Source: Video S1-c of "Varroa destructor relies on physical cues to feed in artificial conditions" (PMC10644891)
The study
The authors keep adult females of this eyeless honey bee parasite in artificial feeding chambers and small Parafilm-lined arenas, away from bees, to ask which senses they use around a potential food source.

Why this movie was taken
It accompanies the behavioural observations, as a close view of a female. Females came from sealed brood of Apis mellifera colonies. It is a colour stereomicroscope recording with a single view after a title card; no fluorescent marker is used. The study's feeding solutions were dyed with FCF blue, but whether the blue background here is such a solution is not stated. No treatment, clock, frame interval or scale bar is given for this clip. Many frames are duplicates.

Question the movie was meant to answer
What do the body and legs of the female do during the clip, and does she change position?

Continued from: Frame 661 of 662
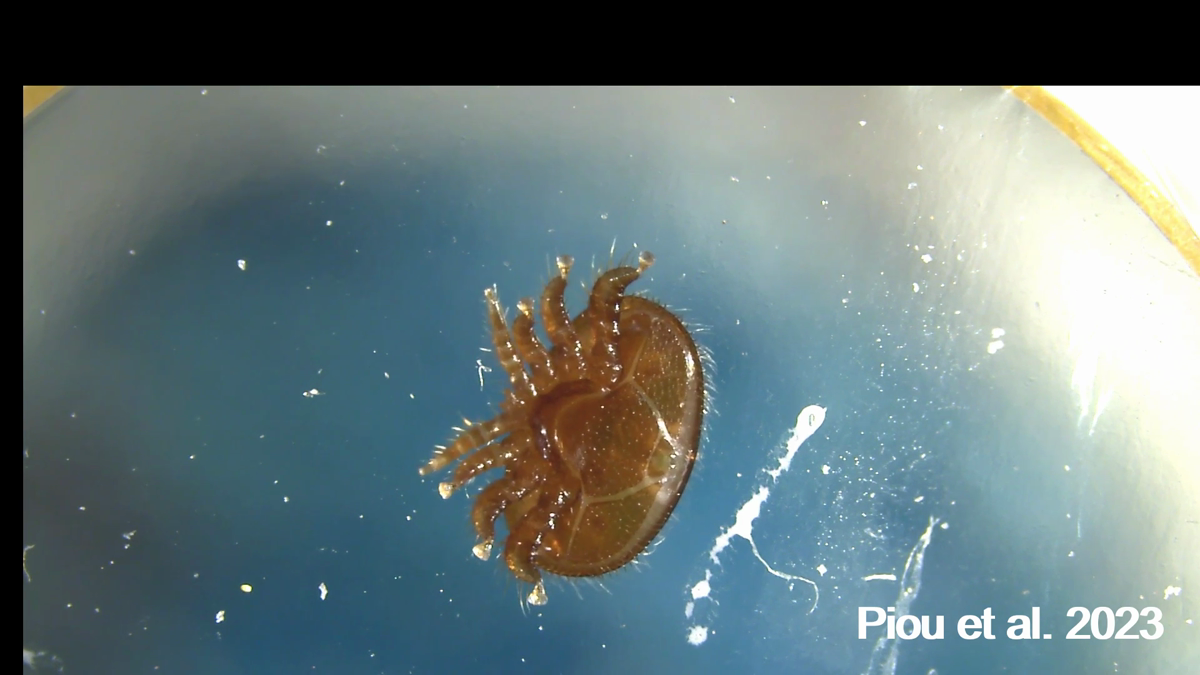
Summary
The adult *Varroa destructor* female holds on with the soft pads of her six walking legs and repeatedly jolts her body over those fixed points. Probably leg muscles bend the joints while internal fluid pressure helps extend them. The forelegs, whose tips carry odour-sensing pits, are free to move and often sweep with the jolts.

She comes into view by frame 181 and stays nearly still until about frame 215. Eleven jolts follow, peaking at about frames 217, 255, 281, 329, 363, 413, 449, 517, 553, 611 and 645. Most move her shields by 1–5% of her body length; the last moves them by about 16% and turns her by about 13 degrees. Each starts within about two to four frames, and most then fall to about half or less of their peak within some ten frames. The one at 517 is an exception: it appears in a single step and is held, and part of it may be missing from the recording. She ends about 7% of her body length to one side and turned by four to five degrees, mostly because of the last jolt.

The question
The movie largely answers this. Her body jolts, with a mean gap of about 43 frames and a range of 26 to 68, so the pulse recurs but is not regular. Her walking legs bend and straighten beneath it. All six walking-leg pads stay in the same places relative to fixed specks, even through the large turn, so she changes posture without stepping. One foreleg sweeps forward clearly in about half of the jolts, and the other mostly rolls, with its large sweep in the last.

The "pulsating" of the title is therefore most likely this series of jolts. Leg-driven rocking explains it better than shield contraction, because the ventral shields move as one plate and no seam clearly folds. A change in body height would be missed from below; in the companion side view, a female's rim also abruptly sinks or rises over planted feet. Other workers report strong "jolting" vibrations from *Varroa* mites outside their usual environment (PMC10290145), but whether that is the same behaviour is not shown here. Without a clock, the real rate is unknown, as are the trigger and function.

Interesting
1. The six pads hold through the large turn. This could mean that strong adhesion lets her brace without stepping, as would be useful on a moving bee. I am confident that they hold, but less sure about adhesion, since her support is not visible. Test by measuring detachment force and filming contact on smooth film and bee cuticle.

2. The jolts start fast, mostly relax slowly, and vary in direction. During the largest, walking legs bend on one side and straighten on the other, then reverse. This probably reflects brief, side-specific muscle bursts acting with shared fluid pressure. I am confident of the time course, but not of the mechanism. Test with high-speed views from below and the side, joint tracking and muscle recordings.

3. Large foreleg sweeps come with body jolts, often peaking just after them, but several jolts lack a clear sweep. This suggests a shared trigger with an optional leg response; the sweep could also reposition the odour pits. I am fairly confident of the timing, but unsure that it is sampling. Test by presenting bee odour or clean air from different directions, with the pits intact or covered, and scoring jolts and sweeps blind.

